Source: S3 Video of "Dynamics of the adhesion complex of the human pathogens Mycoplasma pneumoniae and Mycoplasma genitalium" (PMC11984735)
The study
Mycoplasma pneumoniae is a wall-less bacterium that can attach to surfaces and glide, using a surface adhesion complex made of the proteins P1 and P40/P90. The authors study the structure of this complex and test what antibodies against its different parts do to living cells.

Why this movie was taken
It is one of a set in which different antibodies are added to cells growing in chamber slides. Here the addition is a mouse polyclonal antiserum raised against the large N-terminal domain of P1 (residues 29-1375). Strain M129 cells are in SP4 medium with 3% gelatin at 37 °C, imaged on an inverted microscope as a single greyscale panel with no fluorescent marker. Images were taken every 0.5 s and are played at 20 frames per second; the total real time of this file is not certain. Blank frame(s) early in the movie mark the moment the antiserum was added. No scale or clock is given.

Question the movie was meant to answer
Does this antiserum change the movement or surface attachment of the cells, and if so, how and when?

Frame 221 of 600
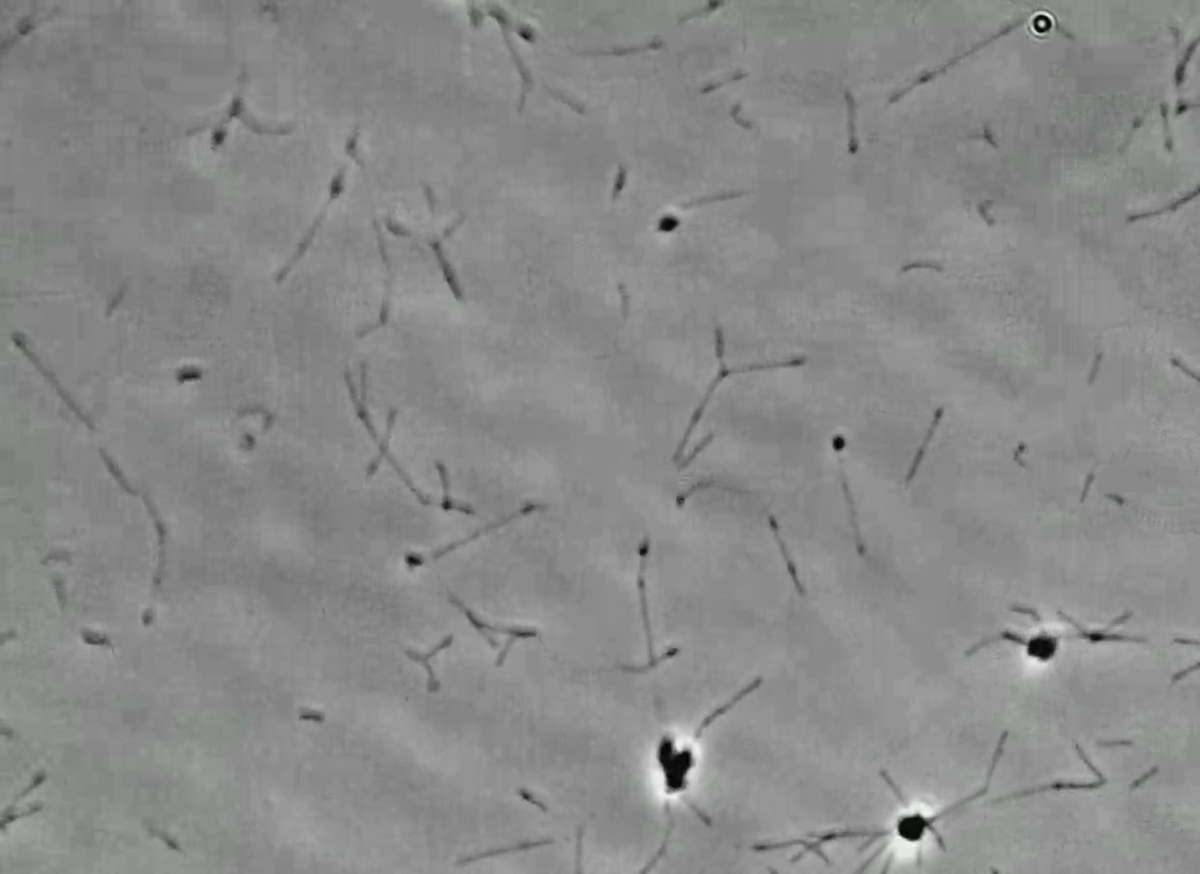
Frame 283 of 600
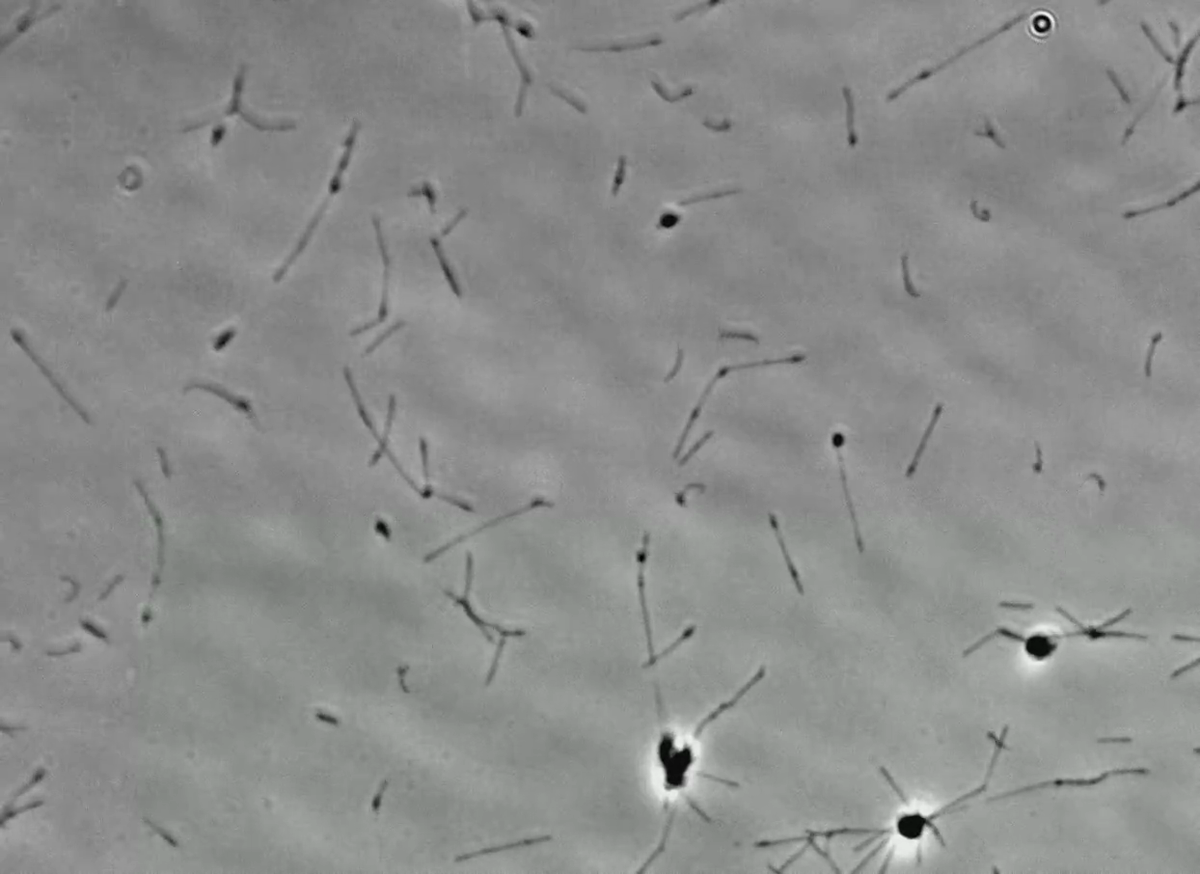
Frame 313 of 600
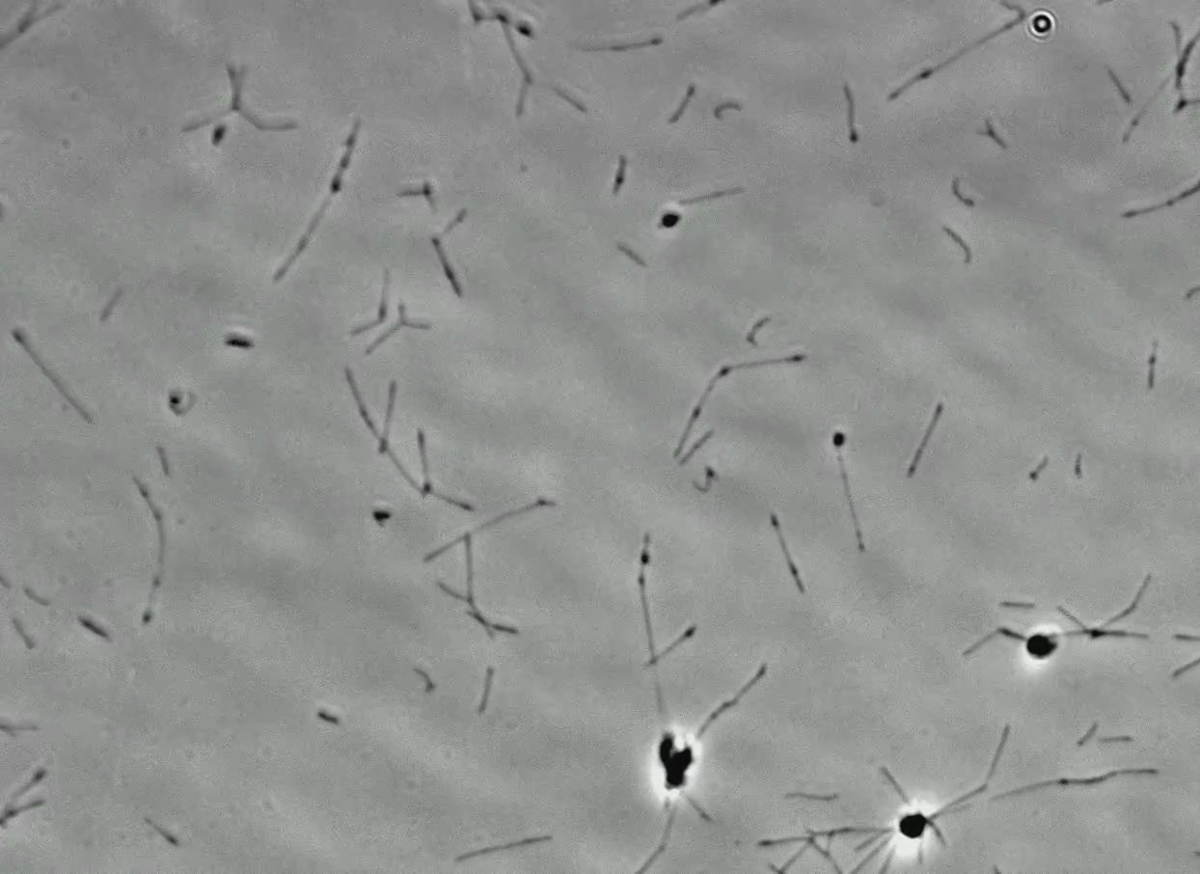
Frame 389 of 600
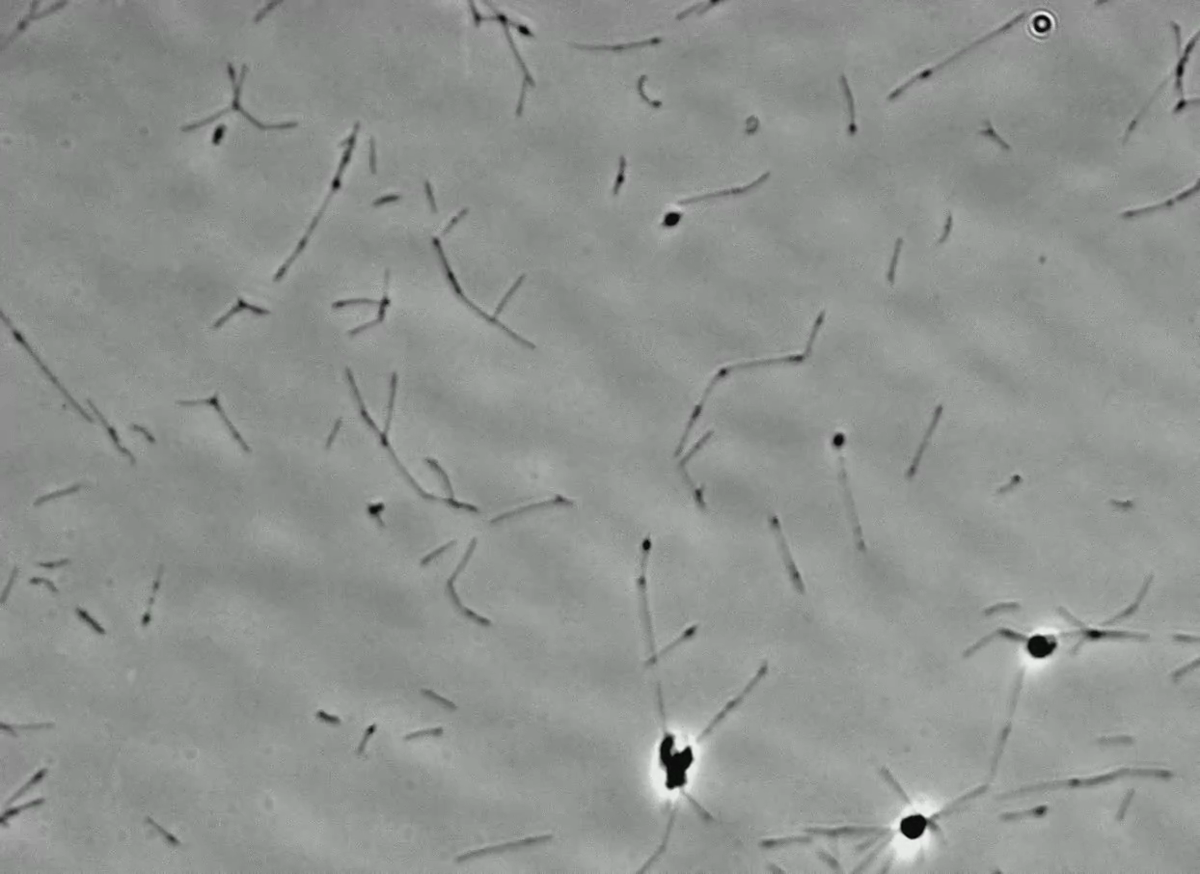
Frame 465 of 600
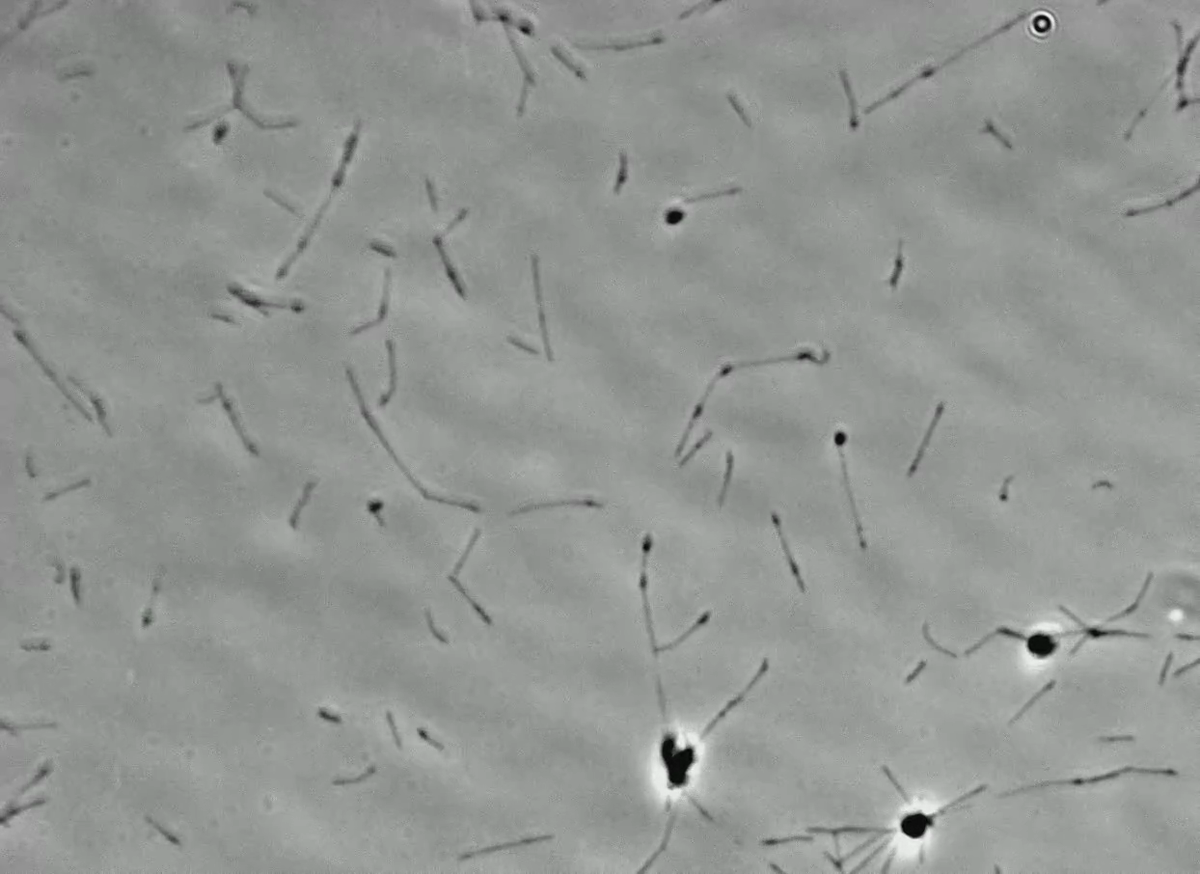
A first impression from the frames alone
A cell parked for well over a hundred frames appears to start moving again long after the antiserum. In the sampled frames a short cell lies in nearly the same place and orientation beside the clump's arm from frame 240 to 393, bending a little on the way. It is then tilted at 411 and displaced along the arm by 445. If this is one cell, a long stall in antiserum is not always permanent, so 'not moving' mixes reversible pauses with true blockade. That matters for reading the falling mover share. Identity between sampled frames is inferred, and a neighbour could have pushed or pulled it.

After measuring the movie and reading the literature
A stalled bacterium restarts, rear end first
One bacterium sat almost still for 92 frames long after antiserum was added, then moved on in bursts in which, all three times measured, its rear end shifted first; nothing here ties the stall to the serum, which the authors report does not change gliding, but no movie allows an equally long stall to be checked without serum.

First, what could not be tested: there is no control-serum movie, the pre-addition stretch is too short to hold a 92-frame stall, and no marker shows the attachment organelle. The order of front and rear movement was measured in one cell only.

The cell the first reader picked is real and is one cell, tracked without a break from frame 151 to about 496. It lies bent against the clump from about 117, straightens at 222-224, and sits almost still from 240 to 332, its centre varying by 0.6 px. The reader's single long stall is really several: it advances about 16 px from 333, stalls again until about 400, steps, stalls at 413-428, and then glides away.

In 3 of 3 restarts the rear end moves first and further: 5.4 against 2.3 px, 10.3 against 3.0, 4.7 against 2.3. The cell shortens to about 26-28 px and then travels along its own axis. No neighbour touches it then and the clump arms stay put, so a push or flow is unlikely. I infer that the rear was stuck. Against a simple picture of a front pulling on a fixed rear, that pattern holds in only 1 of 3 stalls; in the other two both ends creep. Focus change and curvature also affect the measured length.

Is it an antiserum effect? Not shown, and not fully excluded. Two cells stall and move off before the addition, but only for about 19-22 frames, and one restarts during a focus disturbance. Three other cells, among 8 candidates viewed, leave long stalls after it. In S2 one cell leaves a stall of about 130 frames, with debris passing. S4 could not be verified. A crude mover share is lower after addition, 0.22-0.33 against 0.33-0.36, but static clump arms and compression damage make it unusable.

The source paper reports no significant effect of this antiserum: 88.9% motile before, 88.2% after. Its scoring window of 50 s to 10 min means a cell paused for 46-92 s could still count as motile, so the pause-versus-blockade warning is fair in principle but has little bearing on the published result.

Resting periods are described in a relative (PMC4207318), and M. pneumoniae is reported to stop and resume around organelle duplication (PMC2759538). A rear load can stall it (PMC8498583). What is left is the rear-first order in one cell. Verdict: observation confirmed, reversible stall supported, antiserum link not supported.

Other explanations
1. Antiserum-linked stall that reverses: about 0.12. For: every long stall seen is after addition; crude mover share is 0.33-0.36 before and 0.22-0.33 after. Against: that share includes static clump arms and damaged frames; the paper gives 88.9% to 88.2% motile. Not excluded for one cell.
2. Pause during formation of a new attachment organelle, then resumption: about 0.15. For: described for M. pneumoniae, as cited in PMC2759538. Against: length falls back within a few frames at each restart; no division seen. No marker, untested.
3. Passive push or flow: about 0.05. For: a floating body crosses the area at about 480-510. Against: later than all three restarts; no neighbour touches the cell at 333, 402 or 429; clump arms fixed. A neighbour passing at about 236-260 did not dislodge it.
4. Replacement, drift or codec artefact: about 0.03; continuous track and sub-pixel stall scatter speak against it.

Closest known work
Nearest: PMC4207318 (opened by keyword): M. gallisepticum gliding, about 60% of cells moving at any time, 'interrupted by short resting periods'. Same: spontaneous pause and resumption. Differs: species; no order of front and rear movement in passages read.
PMC2759538 (opened by keyword): cites earlier work that M. pneumoniae becomes non-motile as a new organelle forms and the old one then resumes gliding. Same: reversible stop in this species. Differs: tied to organelle duplication.
PMC8498583 (opened by keyword): a trapped bead on the back of M. pneumoniae stalls it; M129 stall force 23.7 pN. Same: rear load stops gliding. Differs: artificial load.
PMC8191905 (opened by keyword): no steps above dozens of nanometres in straight-gliding M. pneumoniae. Differs: steady movers selected.
PMC4923136 (opened by keyword): no statement on pauses in the passages returned.
The 2005 P1-antibody study cited by the source was not opened.
Left as new: only the rear-first order of restart, in 1 cell.

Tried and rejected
Automated pause census: 200 pauses of at least 60 frames in the main movie after frame 84, 41 with later movement over 30 px; S2 390 and 45. Viewing 8 candidates per movie showed many clump arms, crossings or merged outlines, so these are not used as rates.
Before/after windows: mover share 0.33-0.36 before, 0.22-0.33 after; restarts 6 in frames 1-79, 3-11 in equal later windows. The share goes in the direction of a fall, against my reading, but cannot be interpreted because of static arms and compression damage.
Area as growth: rejected, it changes with focus.
Front creep with fixed rear as a general feature of the stalls: rejected, 1 of 3.
A check failed for memory and was rerun in crops.

